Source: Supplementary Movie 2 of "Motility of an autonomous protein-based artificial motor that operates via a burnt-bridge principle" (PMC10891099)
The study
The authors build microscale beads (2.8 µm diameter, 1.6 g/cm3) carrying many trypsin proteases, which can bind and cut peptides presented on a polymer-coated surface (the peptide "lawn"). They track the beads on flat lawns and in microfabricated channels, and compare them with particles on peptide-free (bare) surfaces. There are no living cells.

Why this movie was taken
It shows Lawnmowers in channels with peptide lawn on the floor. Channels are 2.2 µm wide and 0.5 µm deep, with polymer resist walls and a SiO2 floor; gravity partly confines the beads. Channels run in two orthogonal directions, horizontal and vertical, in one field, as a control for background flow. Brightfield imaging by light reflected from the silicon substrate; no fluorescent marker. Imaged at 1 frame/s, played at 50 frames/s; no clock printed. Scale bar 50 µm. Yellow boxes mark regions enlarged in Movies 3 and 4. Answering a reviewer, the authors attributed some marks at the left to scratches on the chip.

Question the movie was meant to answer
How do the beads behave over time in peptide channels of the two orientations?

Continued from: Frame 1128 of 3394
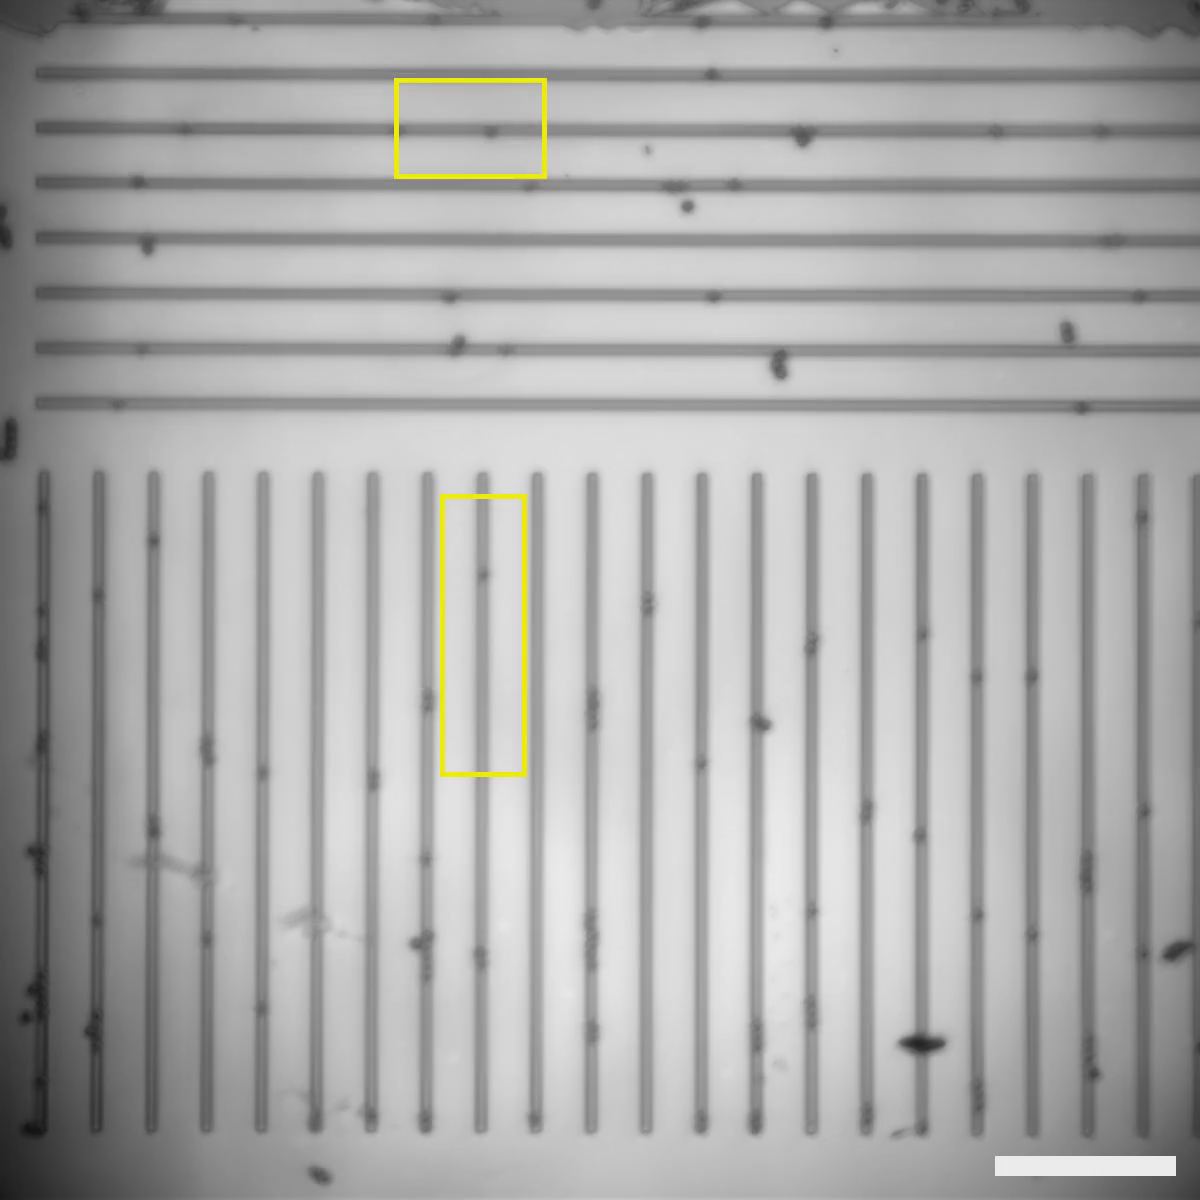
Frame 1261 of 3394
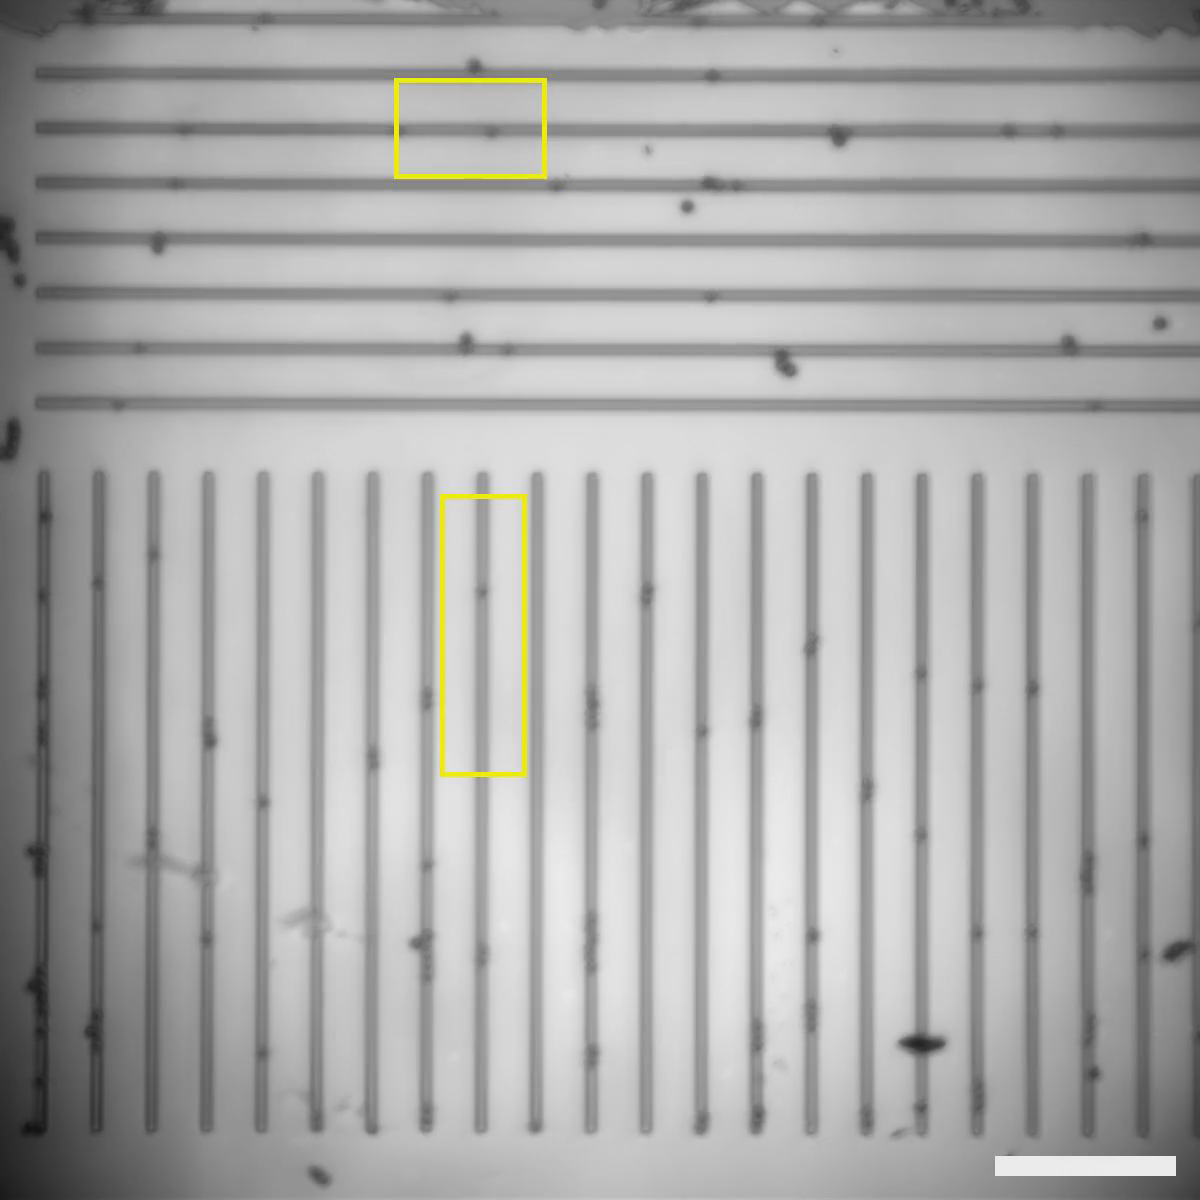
The rightward and downward push returns, and more Lawnmowers drop out of it by locking in place. A cluster near the left end of a horizontal channel, which had been advancing with the drift, slows and stops with open track ahead; the pivoted cluster lower down stays fixed; and a vertical-channel bead stops near the end. Neither horizontal cluster has an obstacle in front, so bonds or nonspecific sticking are the likelier brakes.

In one upper horizontal channel a cluster advances about 11 µm right and catches up with the single bead ahead, which is not held but jitters over about 5 µm. Two other beads in that channel go right by about 8–10 µm. Two beads that have climbed onto peptide-free resist travel right and down, which trypsin cleavage cannot power. One bead opposes this drift: in the boxed horizontal channel it travels about 12 µm left and rises briefly onto the lip midway, so lawn contact was not continuous.

Vertical channels stay mixed, with descents of 7–13 µm and several climbs of 5–9 µm. The boxed vertical bead adds about 5 µm downward without clear retracing. The right-of-centre lip bead returns to its channel, and a resist cluster settles into a lower horizontal one.

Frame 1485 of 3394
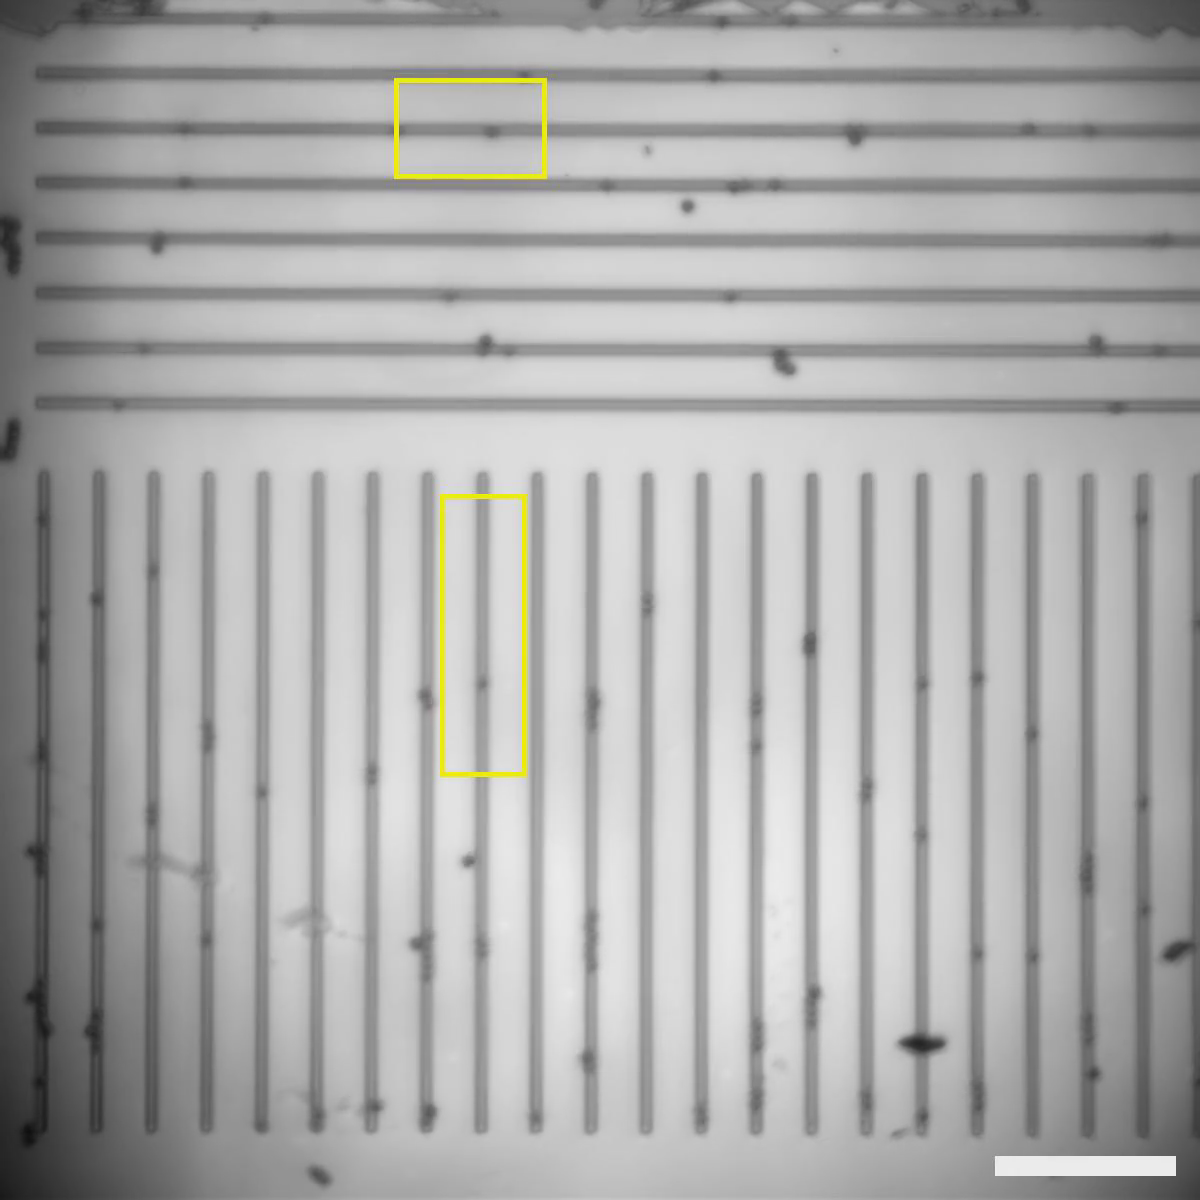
The boxed vertical Lawnmower now makes its clearest sustained run, about 24 µm downward, against roughly 6 µm expected from diffusion over 224 s. It pauses briefly about midway, then resumes without visible retracing. Burnt-bridge rectification would fit, but so would a weakly tethered bead that diffuses and drifts: in the authors' companion movie of bare channels, with no peptide, one particle covers 23 µm in the same time.

Downward drift alone is inadequate: two beads in one far-right vertical channel climb 10–12 µm while beads in a nearby channel descend about 6 and 14 µm. Horizontal channels still favour rightward runs, up to about 14 µm, so drift probably persists there. One bead leaves its vertical channel, crosses about 15 µm of peptide-free resist rightward and drops into the next channel, a journey trypsin cleavage cannot power.

Arrest and crowding also limit travel. The bead ahead of the boxed-channel cluster stops early in this interval and does not move again. A vertical bead descends about 15 µm to join a cluster, and a horizontal cluster closes on a stationary neighbour. A resist bead that never moves shows that nonspecific sticking probably arrests some beads without peptide.

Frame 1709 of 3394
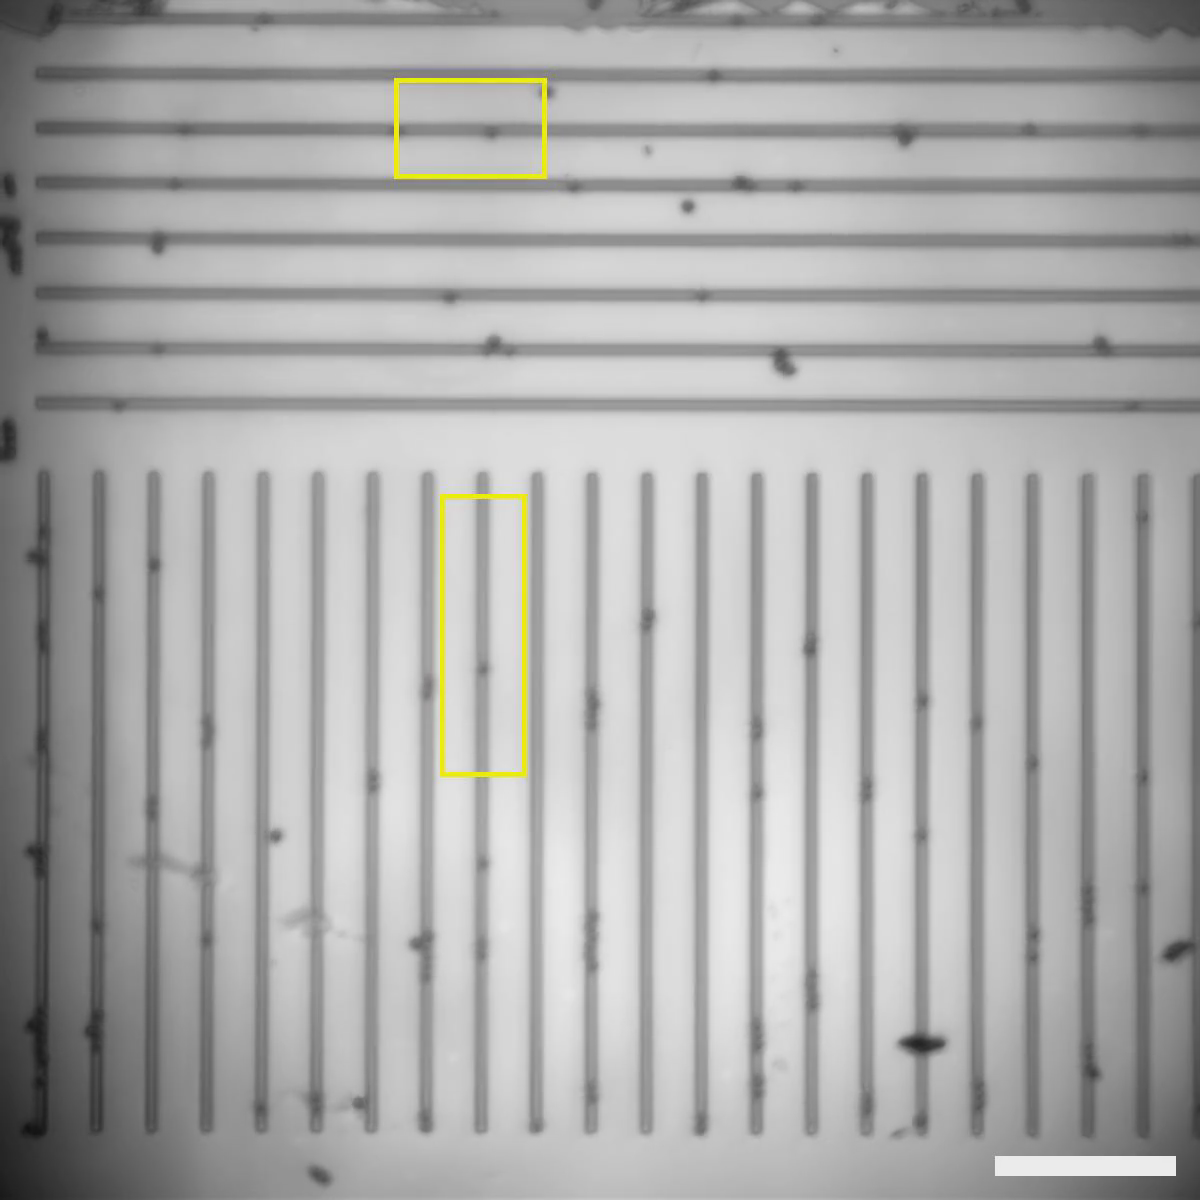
The boxed vertical Lawnmower now wanders: it climbs about 4 µm in the first 40 s, returns fully to its lowest point, climbs about 7–8 µm over the next 70 s and ends about 4 µm up, so it crosses the same stretch of track several times. Durable burnt-bridge bias should resist this, so its earlier 24 µm run is weak evidence for rectification, though one pass may leave peptide uncut.

Peptide-free resist shows transport without cleavage. A right-hand vertical bead climbs out, crosses about 15 µm rightward and joins a bead in the next channel, while a small aggregate travels right to the leftmost channel. Horizontal clusters and beads also advance, up to 14 µm, yet two single beads go left by 8–9 µm, only modestly beyond the roughly 6 µm expected from diffusion. Vertical descents reach 12–13 µm, while two far-right channel-mates climb 6–7 µm. Drift therefore probably coexists with diffusion.

A left-hand vertical bead that has wandered over tens of micrometres stops about halfway through the interval and is then fixed, again with no visible obstacle. Trapping remains reversible: a resist bead drops into the boxed vertical channel, while one vertical and one upper horizontal bead escape.

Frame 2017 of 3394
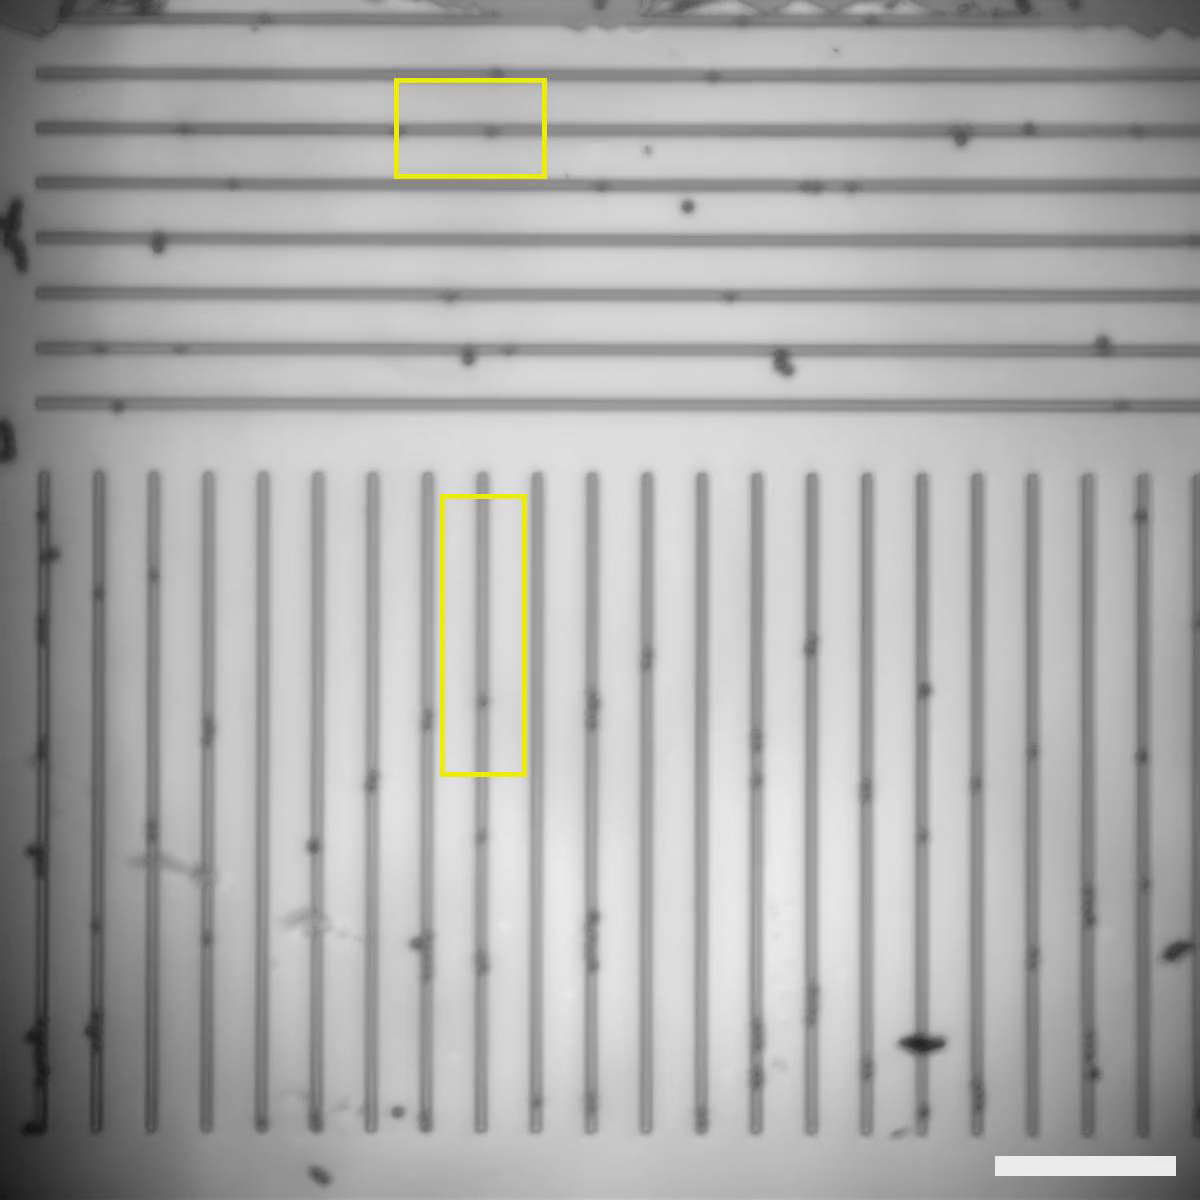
Shared rightward drift probably dominates the horizontal channels again, with attachment deciding who follows. In one upper channel two single Lawnmowers and a cluster with a lead bead all advance, by 7–20 µm against roughly 7 µm expected from diffusion over 308 s. In the boxed channel a protruding cluster goes about 15 µm right while several single beads stay locked where they stopped earlier.

The boxed vertical bead joins them. It descends about 10 µm, first recrossing its recent climb and then gaining about 6 µm of new track, and during roughly the last minute it stops completely, holding its place to within about 0.3 µm where before it always jittered. Engagement of several trypsins with fresh peptide would give this switch from wandering to arrest; nonspecific sticking would look the same.

Exceptions persist: a lower-channel aggregate swings across its channel and moves about 6 µm left, leaving a stationary companion. An upper resist bead also drifts leftward before dropping into a channel. Vertical runs mostly descend, up to 17 µm, but two beads climb 6–7 µm. Another resist bead moves right and reaches a vertical channel.

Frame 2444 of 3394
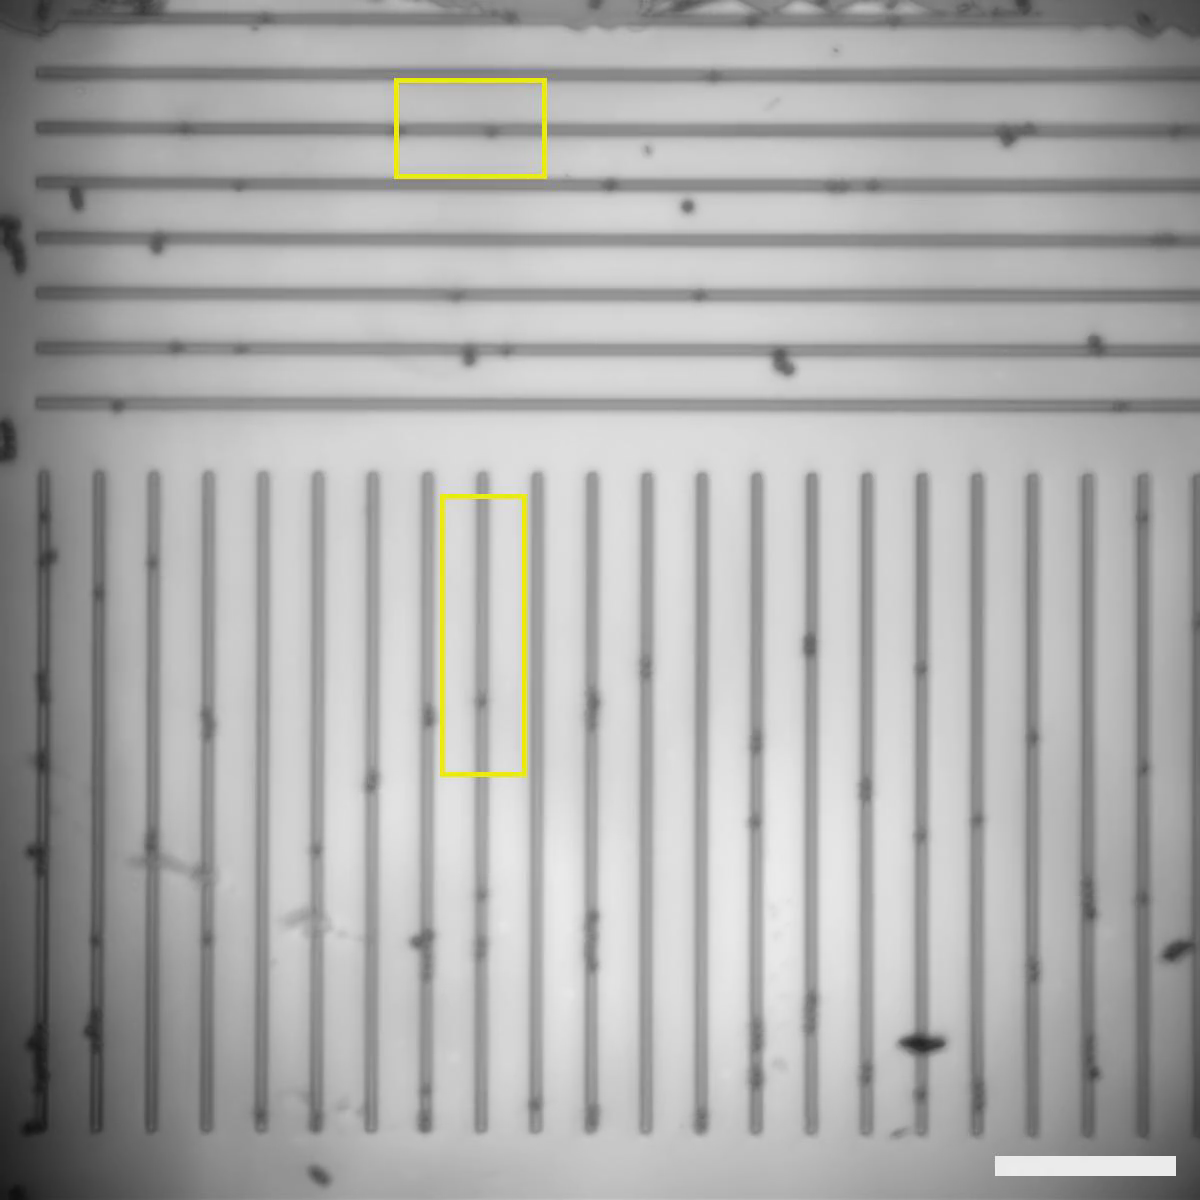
Arrest now works in both directions: some Lawnmowers stay locked and others come free. The boxed vertical bead does not move at all, while its neighbour below descends about 15 µm. In the lowest horizontal channel a bead stops for good about a minute in. Meanwhile a middle-channel bead that had not moved since the start, about 37 min, begins to wander, and a right-hand vertical bead frees itself after about 14 min. Slow cutting or unbinding of the last holding bonds would give such late release, though loosening of nonspecific sticking is possible.

Passive drift looks sufficient for the longest horizontal runs. In the second-lowest channel two Lawnmowers advance fairly steadily rightward by about 22 and 16 µm, against roughly 8 µm expected from diffusion over 427 s, and an aggregate at the left crosses peptide-free resist at a similar 0.04 µm/s, where trypsin cleavage cannot power it. The boxed-channel cluster travels about 13 µm and closes on a locked bead, a clear obstruction. Opposing the push, one middle-channel bead goes about 8 µm left, and an upper-channel bead climbs out and probably crosses upward into the topmost channel.

In vertical channels the longest runs descend 9–15 µm, while a few beads climb 4–6 µm.

